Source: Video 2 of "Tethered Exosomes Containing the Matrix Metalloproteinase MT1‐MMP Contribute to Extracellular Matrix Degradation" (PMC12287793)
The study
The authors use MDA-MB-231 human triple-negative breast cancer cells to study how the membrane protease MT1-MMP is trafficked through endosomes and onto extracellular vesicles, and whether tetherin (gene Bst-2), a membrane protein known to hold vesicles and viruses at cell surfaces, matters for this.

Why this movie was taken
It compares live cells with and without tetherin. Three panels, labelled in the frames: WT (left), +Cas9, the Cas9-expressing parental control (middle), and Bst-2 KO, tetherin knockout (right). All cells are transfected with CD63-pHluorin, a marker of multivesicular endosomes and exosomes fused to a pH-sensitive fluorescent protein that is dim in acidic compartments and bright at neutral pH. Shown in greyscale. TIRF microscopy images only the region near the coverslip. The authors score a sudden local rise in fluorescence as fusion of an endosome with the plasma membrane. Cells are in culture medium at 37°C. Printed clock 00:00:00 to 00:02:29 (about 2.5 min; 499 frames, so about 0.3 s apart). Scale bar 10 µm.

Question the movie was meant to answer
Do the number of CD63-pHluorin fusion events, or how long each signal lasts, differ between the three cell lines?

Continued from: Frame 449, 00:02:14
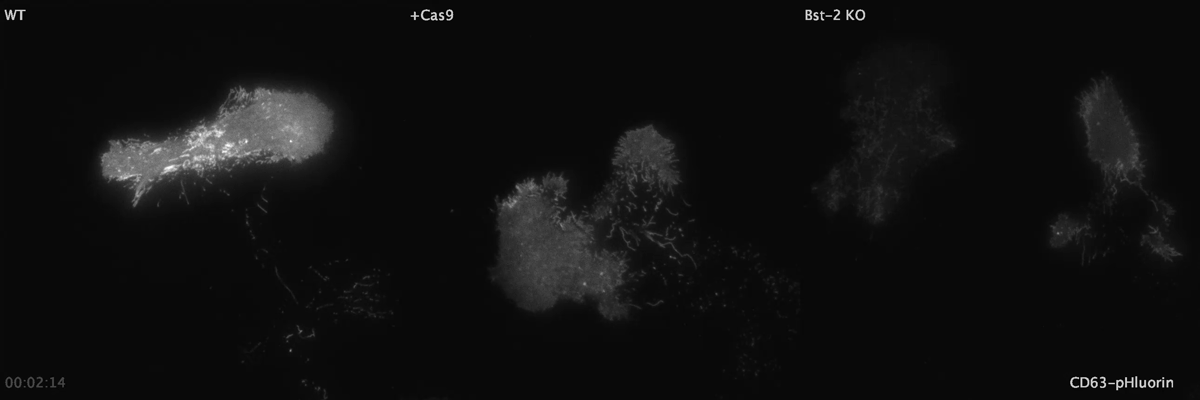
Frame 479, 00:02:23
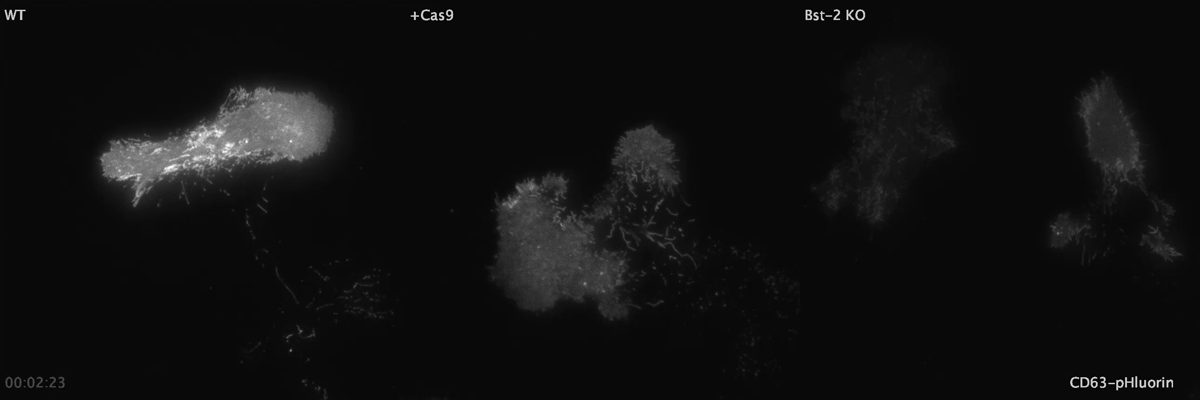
The +Cas9 cell fuses another small compartment at about 00:02:22: a compact CD63-pHluorin spot jumps within a frame in the main body, loses half its signal in about a second and is nearly gone by the end of the interval. A weaker, still briefer flash occurs in the same body near 00:02:15. Neither the WT nor the knockout cells show an equally clear jump in these nine seconds.

In the WT broad end, the sharp spot neither spreads nor dims, and a second compact spot near the waist also persists with only flicker. Both fit confined CD63, on attached exosomes or in a stable membrane cluster, rather than new secretion. The +Cas9 lobe keeps its puncta. That cell's outer side, away from its neighbour, appears to creep outward by a few tenths of a micron at most and looks ragged, probably through small protrusions.

The knockout lobe still carries its compact puncta, including the one beside the original spot that was delivered at about 00:00:48. That CD63 has stayed in place for about a minute and a half without tetherin, so something else can hold it.

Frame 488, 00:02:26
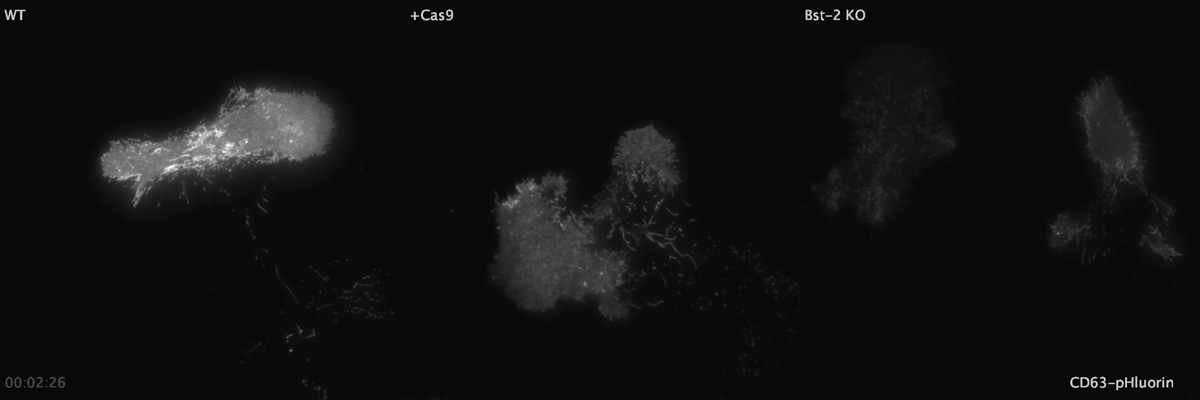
No line shows a convincing new endosome fusion over these three seconds, and the cells simply keep their exposed CD63 where it was. The WT sharp spot in the broad end and the compact one near the waist stay fixed without a halo, so their CD63 is still not mixing with the surrounding membrane. The +Cas9 lobe puncta and the knockout lobe's compact spots also persist, and the +Cas9 outer edge shows no clear further advance.

With the recording nearly over, every line has given around ten or more abrupt CD63-pHluorin flashes, so tetherin is not required for endosomes to fuse. The +Cas9 cell has flashed most often and most briefly, although it has tetherin, so the difference is not explained by the knockout. With one or two cells per line, which differ in brightness and therefore in how small a fusion can be seen, number and duration cannot be compared reliably. That needs scoring across many cells.

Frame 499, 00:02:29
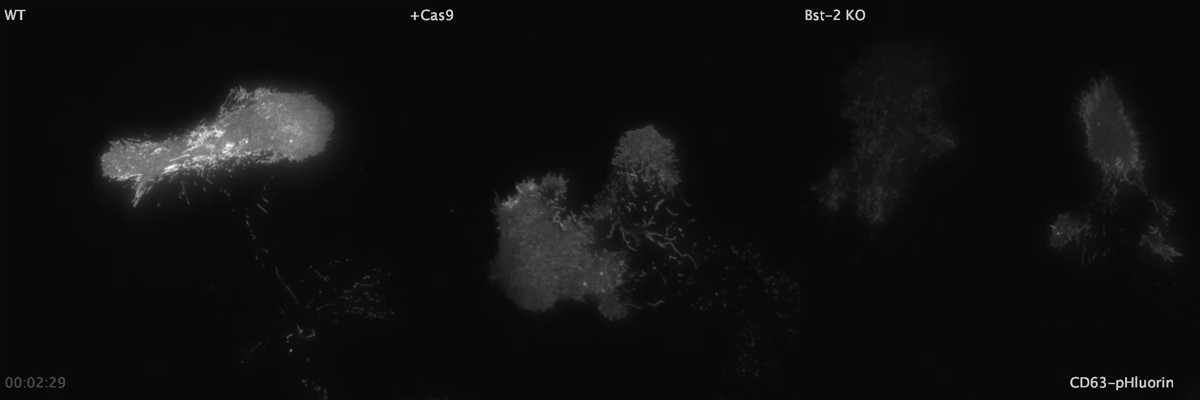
The recording ends with no new endosome fusion in any line; the cells simply keep the CD63 they have already exposed. In the +Cas9 lobe, the two compact CD63-pHluorin puncta hold their positions with only flicker, as they have since the recording began. Free CD63 would have dispersed long before, so attached exosomes, a stable membrane cluster or a neutral endosome at the membrane probably keeps it there; their start was not recorded, so they cannot be scored as fusions. The small spots in the WT broad end and the knockout lobe look softer in the last frame, but so does fine detail across the cells, so this is not scored as CD63 release.

Over the whole movie, each line fused endosomes repeatedly. Most signals lost half their brightness within about one to three seconds, yet lasting remainders occurred both with and without tetherin. That argues against tetherin being essential for fusion or the only means of confining CD63. Smaller effects on event number or duration remain possible and need many cells.

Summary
These breast cancer cells store CD63 in acidic multivesicular endosomes, where pHluorin is dim. Fusion with the plasma membrane exposes the lumen to neutral medium, so CD63-pHluorin jumps in brightness. It then fades as CD63 spreads, exosomes leave, or membrane is retrieved.

All three lines fused compartments repeatedly. Clear one- or two-frame jumps numbered about 10 in WT, 20 in +Cas9 and 13 in the knockout, and many were not circled. The circled events began at 00:00:47 (WT broad end), 00:01:18 (knockout lobe) and 00:01:49 (+Cas9 main body). Other clear ones were at 00:00:01 in WT, 00:01:35 and 00:01:54 in +Cas9, and 00:01:06, 00:01:20 and 00:01:22 in the knockout; even the very dim knockout cell fused near 00:01:34 and 00:01:54. Around many +Cas9 and knockout sites a faint halo widened to about a micron in a second or so, fitting CD63 spreading through the plasma membrane.

Meanwhile, some exposed CD63 stayed in fixed spots, edge protrusions and trailing strands. The bright +Cas9 lobe puncta and the sharpest WT spot were there from the first frame to the last, so their origin was not recorded. The WT broad end advanced by well under a micron once drift is allowed for.

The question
The movie answers this only partly. Tetherin is clearly not essential for fusion. The number of flashes differs more between the two tetherin-positive cells than between WT and knockout, and the ranking changes with how faint a flash is counted, so no tetherin effect on number can be read. Among clear events, the median time to lose half the signal was about 1.5 s in WT, 0.9 s in +Cas9 and 1.8 s in the knockout. The circled events halved in about 6 s, under 1 s and 2 s respectively. The circles do not measure duration: the knockout one stayed about 30 s, although most of its signal went within five.

There is thus no shortening without tetherin here. One knockout spot delivered at 00:00:48 kept a compact remainder to the end, and the WT circled site also kept one. This fits HeLa cells, where tetherin knockout did not change CD63-pHluorin signal duration [PMC5839777], although electron microscopy of HeLa cells treated with a proton-pump inhibitor found about fourfold fewer exosomes at the surface without tetherin [PMC5033606]. One or two cells per line, unequal brightness and focus changes prevent a firm conclusion; a modest effect either way remains possible.

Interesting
1. CD63 signal has at least two fates: most of it goes within seconds, but some sites keep a compact remainder for a minute or more, as at the WT circled site. Full collapse versus retained exosomes or incompletely opened endosomes could explain this. In a companion movie of WT cells, CD63 signals halved in about 3 s and VAMP-2 signals in about 0.9 s, so the briefest +Cas9 flashes may be small carriers with few internal vesicles. The behaviour is clear; the mechanism is a guess. Brief acid and ammonium pulses, with a second exosome cargo label, would distinguish surface-exposed from enclosed CD63.

2. One punctum in the small knockout lobe brightened abruptly several times (about 00:00:40, 00:00:58, 00:01:20, 00:01:39 and 00:02:08), and other fusions occurred within a micron or two. This may be a preferred fusion site, or one endosome opening repeatedly. The repeats are clear, the cause is not; imaging with a docking or SNARE marker would test it.

3. Partly beaded CD63-positive strands remain anchored beyond the cells throughout. They may be retraction fibres, possibly bearing migrasomes, whose formation depends on tetraspanins in other cells [PMC10120322]. The worm-like WT waist structures also persist but slowly rearrange into longer, aligned streaks, suggesting folds, tubules or adhesion-associated membrane. Enrichment of CD63 is uncertain, because folding or closer coverslip contact also brightens TIRF signal. TSPAN4, a general membrane marker and adhesion or MT1-MMP labels would separate these.

